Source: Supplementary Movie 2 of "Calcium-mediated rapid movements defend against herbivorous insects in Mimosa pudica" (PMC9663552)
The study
The authors made transgenic Mimosa pudica (the sensitive plant, known for moving its leaves when touched or wounded) carrying a calcium sensor. They film leaves under a fluorescence microscope to study how calcium and electrical signals relate to leaf movement, and what the movement is for.

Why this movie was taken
It is the wounding case, paired with a touch case in another movie. No drug treatment is mentioned. The cut leaf stands with its petiole in water. One pinna is seen in a single panel: paired leaflets along a central axis (the rachilla), with a tertiary pulvinus (motor organ) at each leaflet base. One leaflet near the tip is wounded with scissors; the white arrow labelled "wounding" marks the site. The sensor is GCaMP6f, brighter when cytosolic calcium rises, shown in false colour (black and purple to red and yellow, presumably low to high; no colour key in the frames seen). The printed clock runs from 0.0 to 25.1 s, 151 frames, about 0.17 s apart. No scale bar is visible in the frames seen.

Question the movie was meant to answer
What happens to the calcium signal and to the leaf after one leaflet is wounded, where, and when?

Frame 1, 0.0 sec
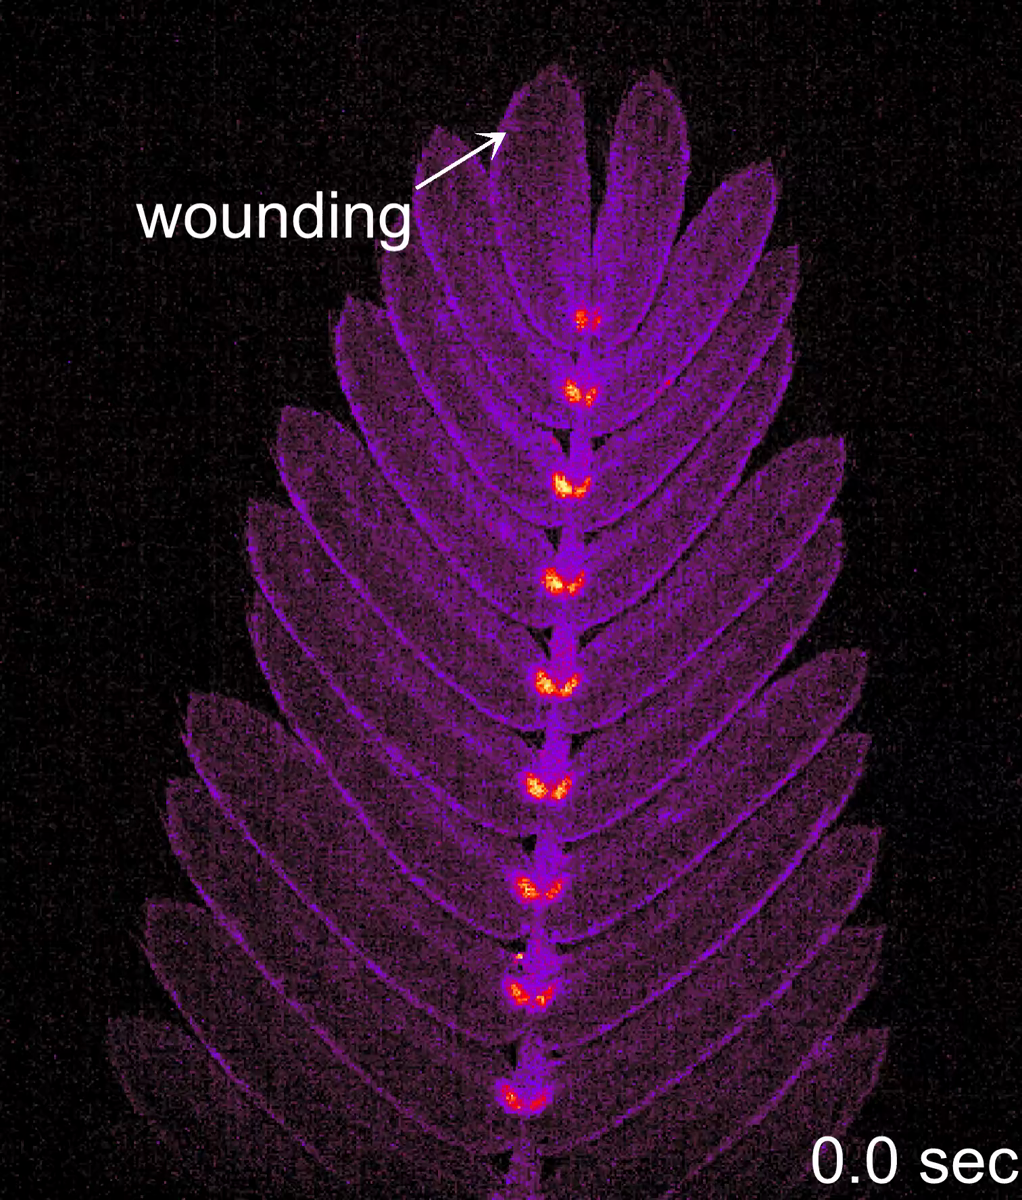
The pinna is at rest, with its leaflets spread in pairs along the rachilla and each one joined to it by a tertiary pulvinus. In Mimosa generally, these small motor organs hold a leaflet open by turgor. When they are excited, motor cells on the upper side lose potassium, chloride and then water, and the leaflet folds upward. Calcium is thought to help couple the electrical signal to that ion loss. Wounding in plants can also send electrical and calcium signals through the vasculature, so cutting one leaflet near the tip asks whether calcium rises beyond the damage, by what route and how fast, and whether it rises before each pulvinus bends.

Nothing has been triggered yet: the leaflet marked for wounding is whole, all the blades are open, and GCaMP6f is low and fairly even across blades and rachilla. The exceptions are the pulvini, which already glow as paired spots at the leaflet bases, about nine pairs in view. Because every pair shows it before wounding, this is a baseline rather than a response. It may reflect higher resting calcium, but small, densely packed motor cells, stronger sensor expression or autofluorescence could produce it too, so only a rise above this level will report signalling.

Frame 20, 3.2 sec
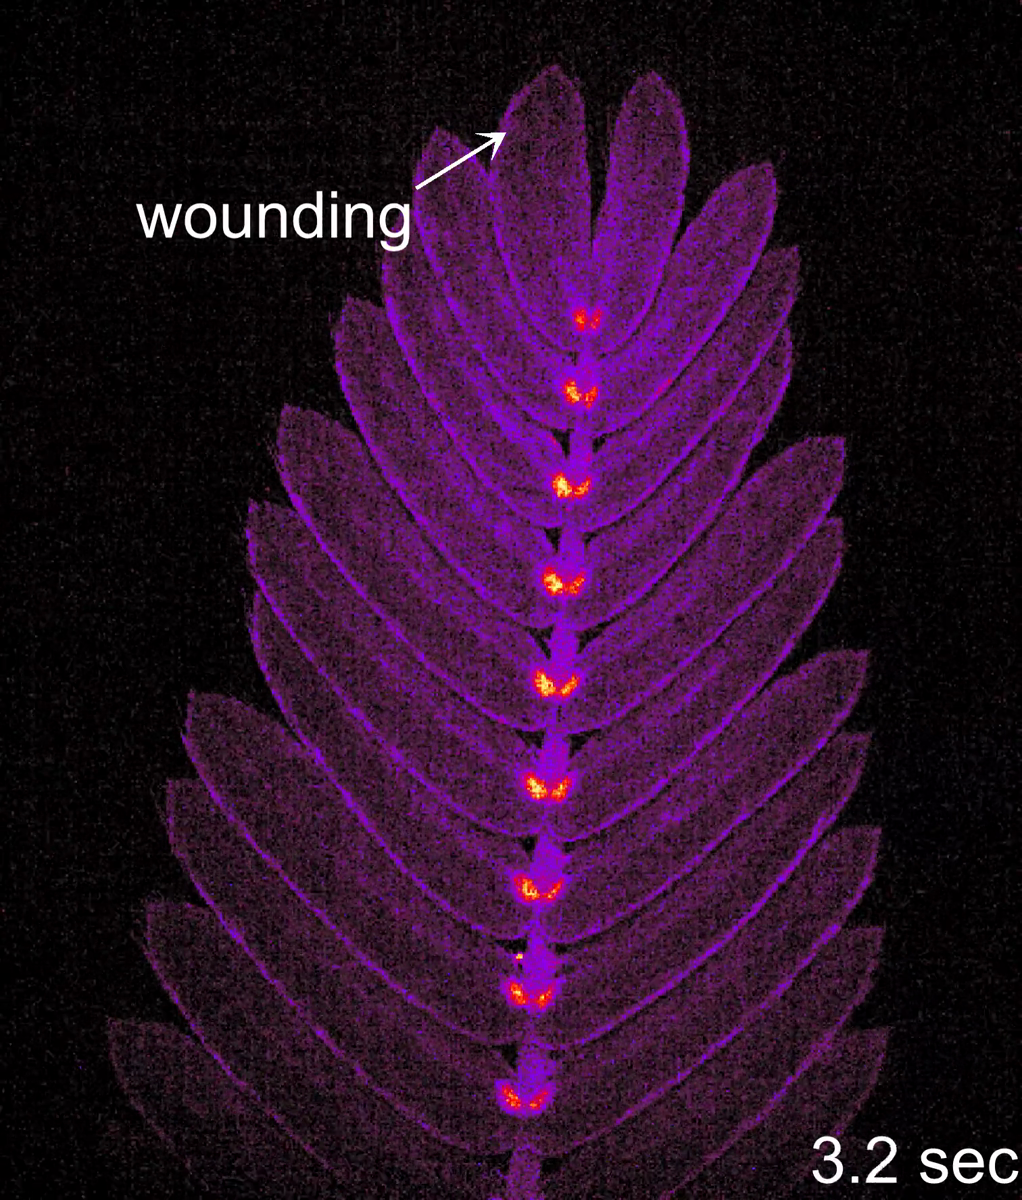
The pinna stays at rest through these 3.2 seconds. The leaflet marked for wounding is still whole, GCaMP6f shows no rise at its tip, along the rachilla or in any blade, and no leaflet has begun to fold. The motor cells are evidently keeping their turgor, since every pair remains spread at the same angle.

The steady pulvinus glow is informative. It holds at about the same level in every pair, with no wave passing from one pair to the next, so it fits a standing property of these organs better than repeated spontaneous calcium spikes, though it cannot separate higher resting calcium from sensor expression or autofluorescence. It also shows that this signal level is compatible with an open leaflet. The stable stretch gives a quiet baseline: a later rise that starts in the cut leaflet and moves outward could reasonably be attributed to the wound rather than to ongoing activity or to the imaging light.

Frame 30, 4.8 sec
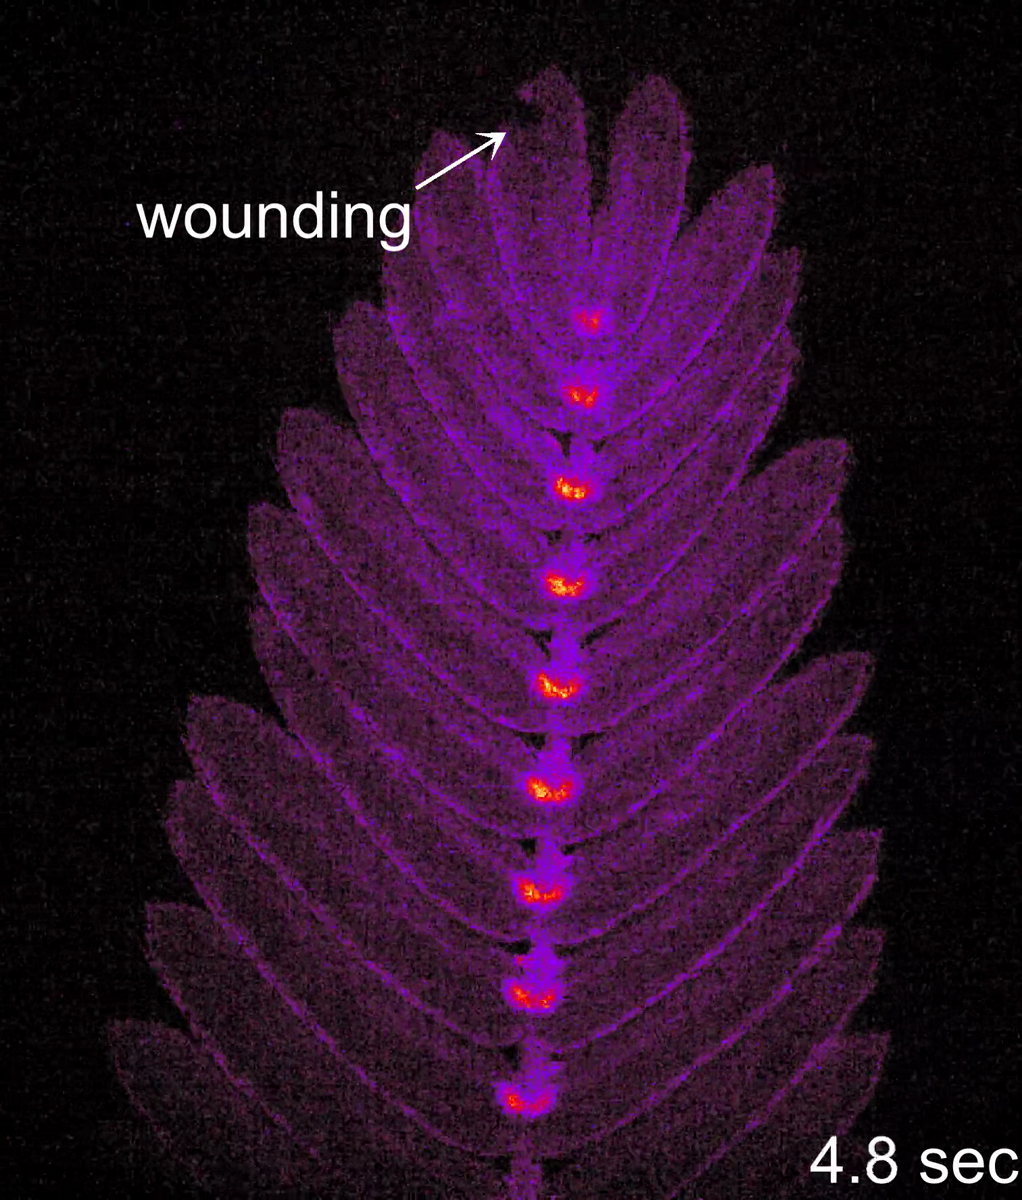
The scissors have now cut the marked leaflet, but no calcium response has formed yet. The blade margin is intact at 3.9 s and breaks near the tip at about 4.0 s. The bite is clear by 4.3 s and leaves a small flap by 4.8 s. Severing the blade bursts cells and probably cuts small veins. In other plants, wounding is proposed to release amino acids that open calcium-permeable channels as they diffuse and are carried through the vasculature (PMC9586480).

Even so, 0.6 to 0.8 s after the first cut GCaMP6f shows no clear rise at the cut edge, along the blade or in the rachilla, and every leaflet remains open. Any early signal is therefore still too small or too local to see, or has not yet been generated. The pulvini look dimmer and their paired spots merge at 4.8 s, but this happens in every pair at once as the leaf begins to shift and blur, so it reflects movement and focus rather than falling calcium. The disturbance still matters biologically, because Mimosa's tertiary pulvini also respond to touch: the scissors are a mechanical stimulus as well as a wound.

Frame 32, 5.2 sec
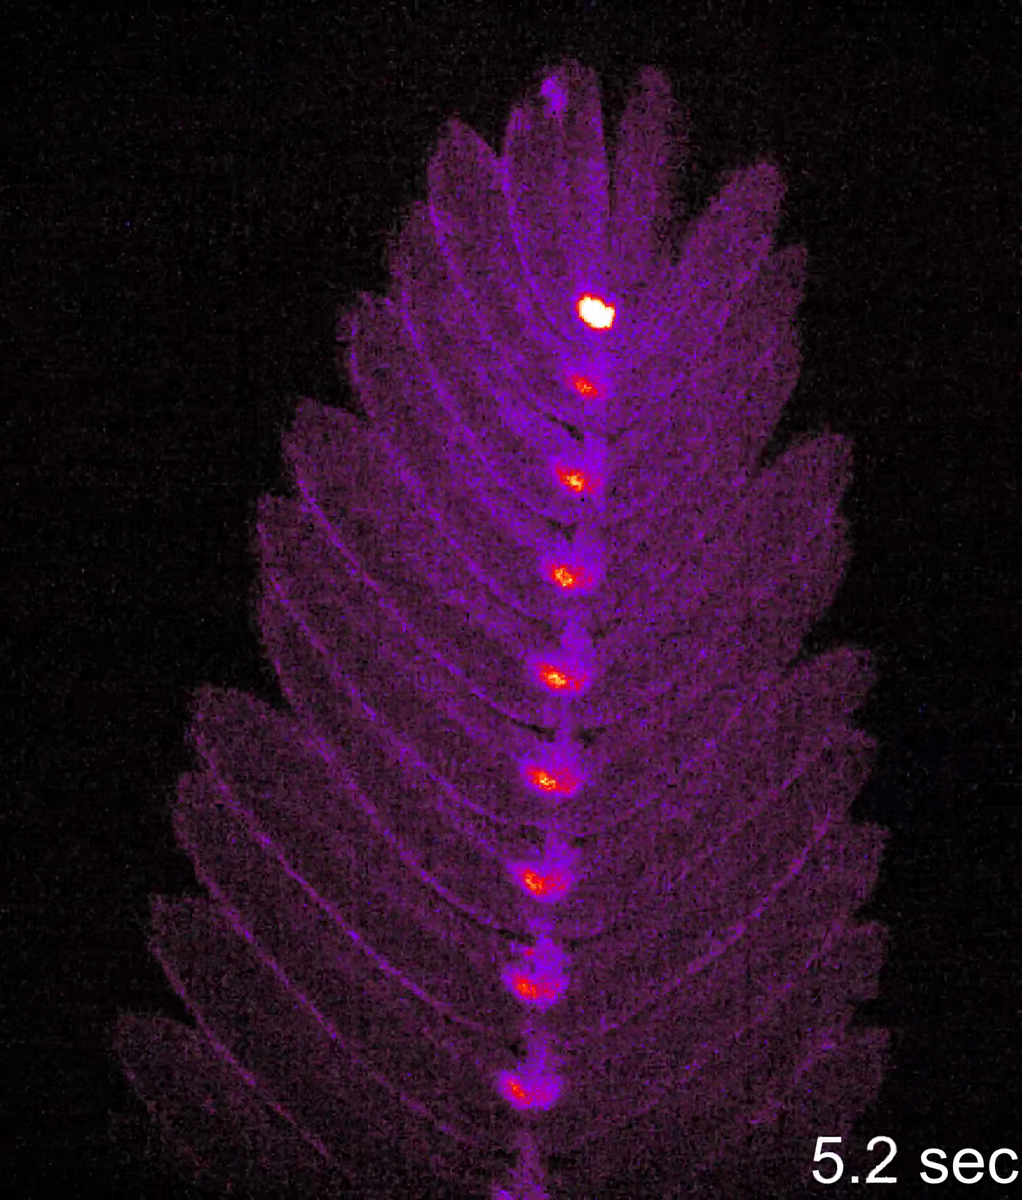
The motor organs of the cut leaflet's own pair have fired, and these leaflets are starting to fold. GCaMP6f in the terminal pulvini jumps from the dimmest resting glow to saturation between 4.8 and 5.0 s, while the leaflets still look open. By 5.2 s both blades of that pair look narrower, and the uncut partner is blurred as it lifts. Calcium therefore rises about one frame (0.2 s) before visible bending, as expected if it helps trigger ion and water loss from the motor cells.

The trigger is ambiguous. The flash comes nearly 1 s after the cut began, but in the very frame in which the whole pinna jerks sideways, probably as the scissors pull free. In a companion touch film of the same study, the terminal pulvini also fire about one frame after contact. A mechanical response is therefore at least as likely as a wound signal running down the vein.

The cut flap brightens from 5.0 s, probably from calcium entering cells at the wound margin, although the flap may also be folding over itself. No calcium wave crosses the rest of the blade, and the next pair has not risen, so both responses are still local.

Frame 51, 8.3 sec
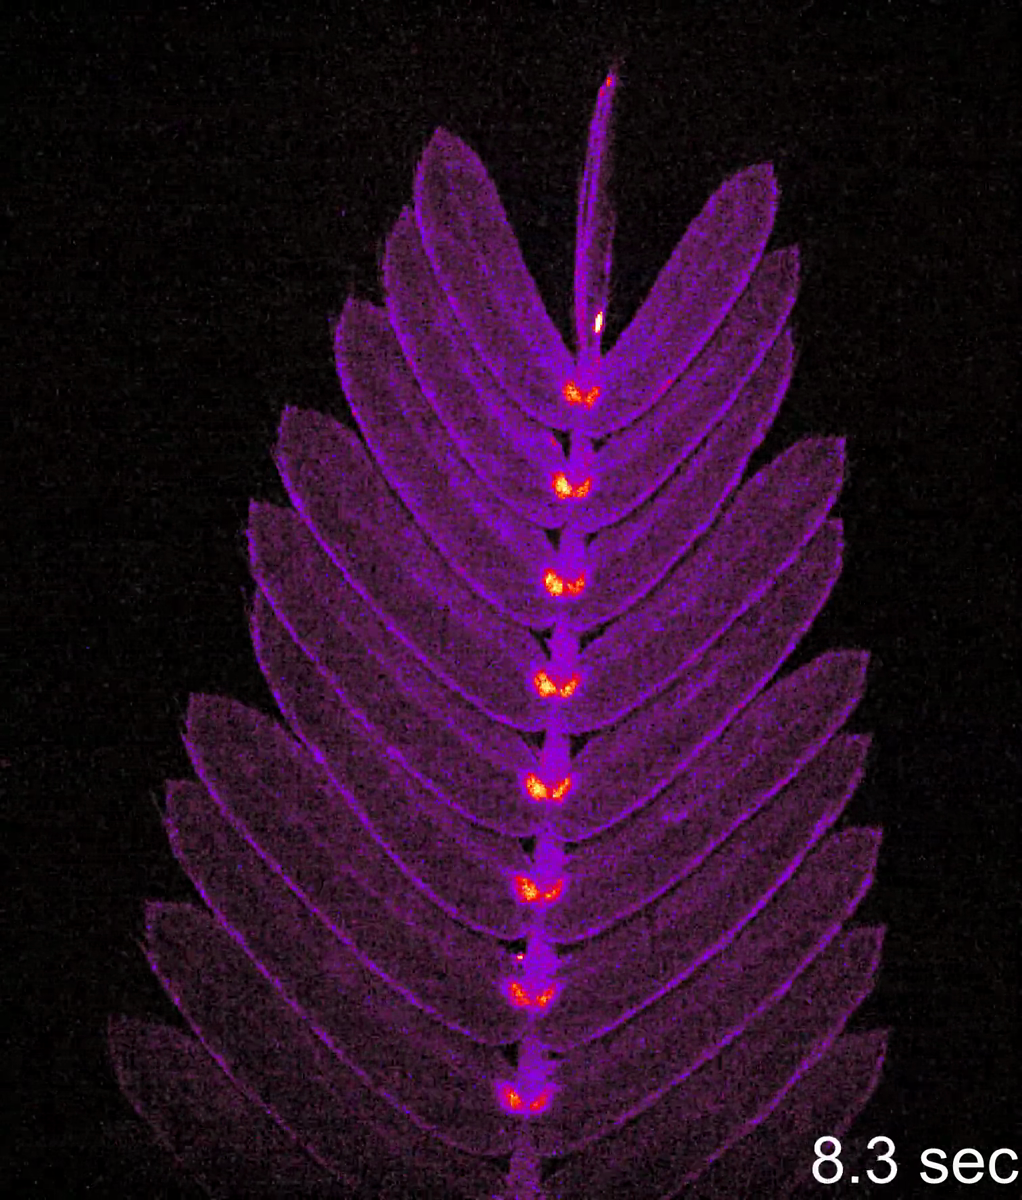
The terminal pair completes its folding while the response pauses short of the next pair. Both terminal blades swing upward and together between 5.2 and about 6.7 s, until they stand pressed together and are seen edge-on, then hold that position to 8.3 s. This speed fits rapid turgor loss in the upper motor cells. Because the uncut partner closes too, the stimulus reached both sides of the rachilla.

The terminal GCaMP6f flash shrinks by 5.7 s and is faint at 6.0 to 6.2 s, but every other pulvinus is blurred and dimmer then as well. By 6.3 s, as focus returns, one flank is saturated again, and it stays so to 8.3 s. Calcium therefore probably stayed high in these motor cells for more than 3 s, rather than flashing briefly and rising again, with folding hiding the other flank. A small bright point also remains at the cut tip, which may be lasting calcium at the wound margin or overlapping tissue.

All the other pulvini regain their sharp paired glow and their leaflets stay open. No wave is visible along the rachilla, so any signal there is probably still too weak to excite the second pair, or is delayed.

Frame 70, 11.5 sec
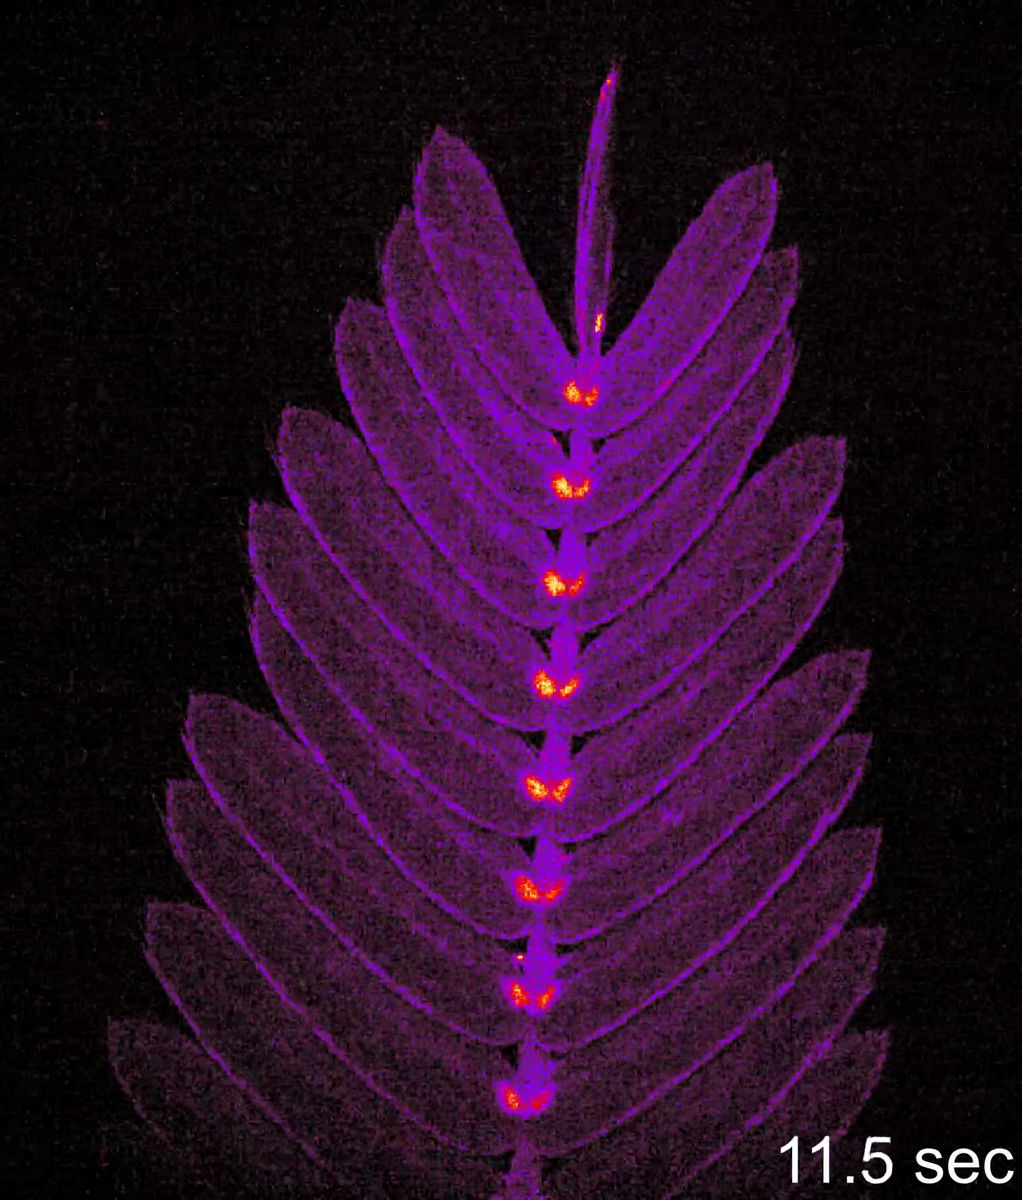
The response stays confined to the terminal pair, now about 7 seconds after the cut. Every other leaflet is still open and its pulvini hold their resting glow, with no GCaMP6f rise along the rachilla.

This pause limits the explanations. Whatever fired the terminal pulvini acted within about 1 s of the cut, and if it were conducting onward at that pace it would have reached the second pair long ago. Probably it was a local response to the pull of the scissors, or a signal that died out or stayed below threshold at the rachilla. A slower signal could still be on its way. In Mimosa, wounding is known to evoke slow variation potentials, linked to chemicals carried in the xylem, as well as faster action potentials (PMC7284940). In a companion close-up of another wounded leaf in the same study, calcium creeps down the cut leaflet's vein for about 15 s before the rachilla responds. Here the folded blade is seen edge-on, which would hide such a front.

The small bright spot at the base of the folded pair shrinks and dims by 11.5 s, which fits calcium slowly being cleared from the motor cells. The leaflets stay shut meanwhile, as expected because regaining ions and turgor generally takes minutes.

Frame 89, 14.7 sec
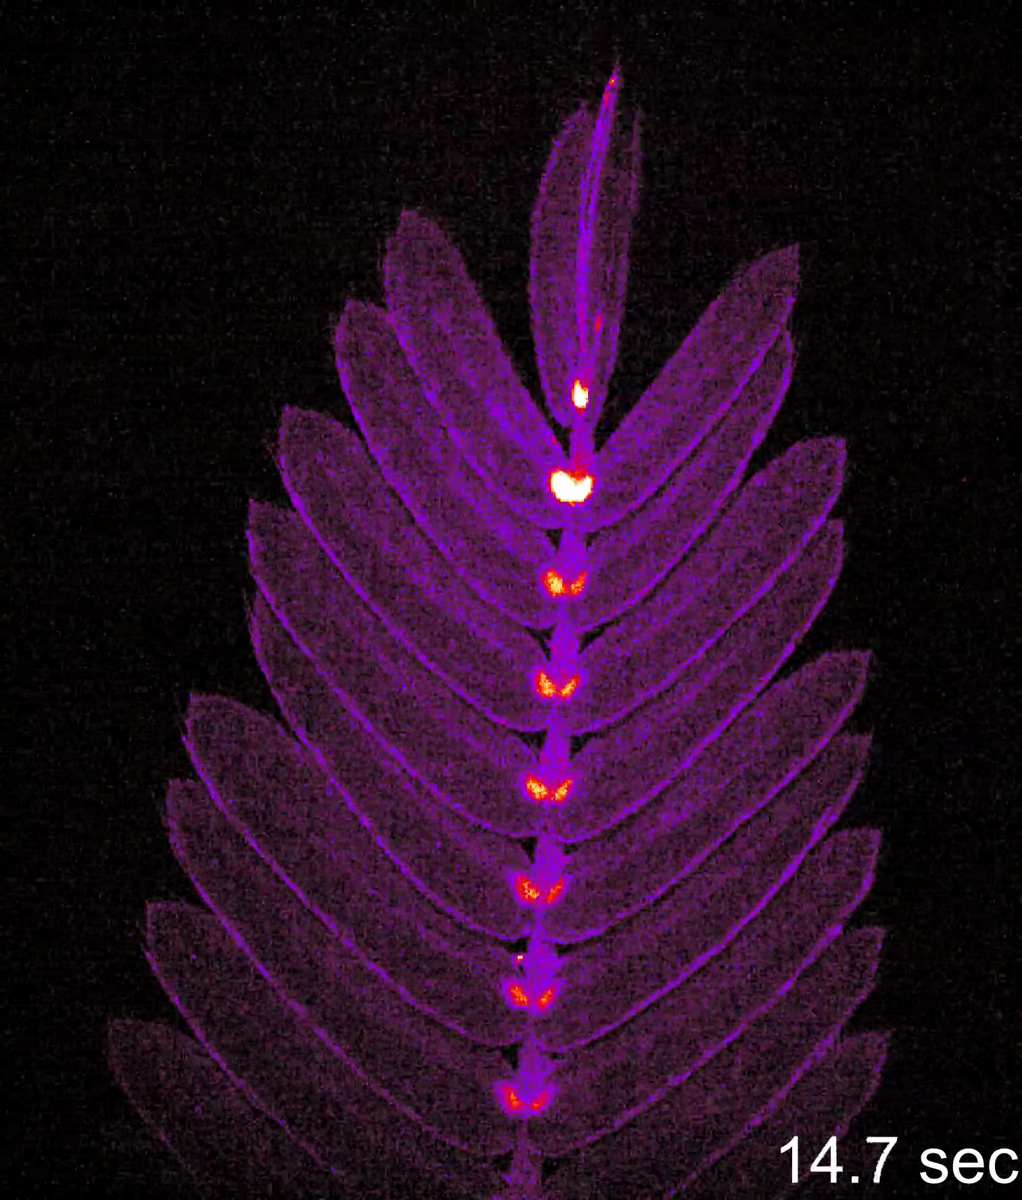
The wound response has broken out of the terminal pair and now travels pair by pair toward the leaf base. The second pair is still open at resting GCaMP6f at 13.9 s. One of its pulvini is already saturated at 14.0 s with the blades still open. Both are saturated at 14.2 s as the blade tips blur and lift, and by 14.7 s the blades are nearly together. The third pair's pulvini have then saturated while its leaflets are still spread, so calcium again rises before bending. More basal pairs remain at rest.

The second pair fired nearly 10 s after the cut, but the third followed within about 0.7 s. This contrast argues against one signal moving steadily. More likely, a slow wound signal finally crossed threshold near the second pair and set off a fast, self-renewing signal, probably in the rachilla vasculature. The rachilla between the two pairs brightens slightly just before the third pair fires, when the second pair's flash is already past its peak. That timing favours a real calcium rise in the rachilla over glare from the flash. The terminal spot keeps fading without a visible second flash, though folding could hide one.

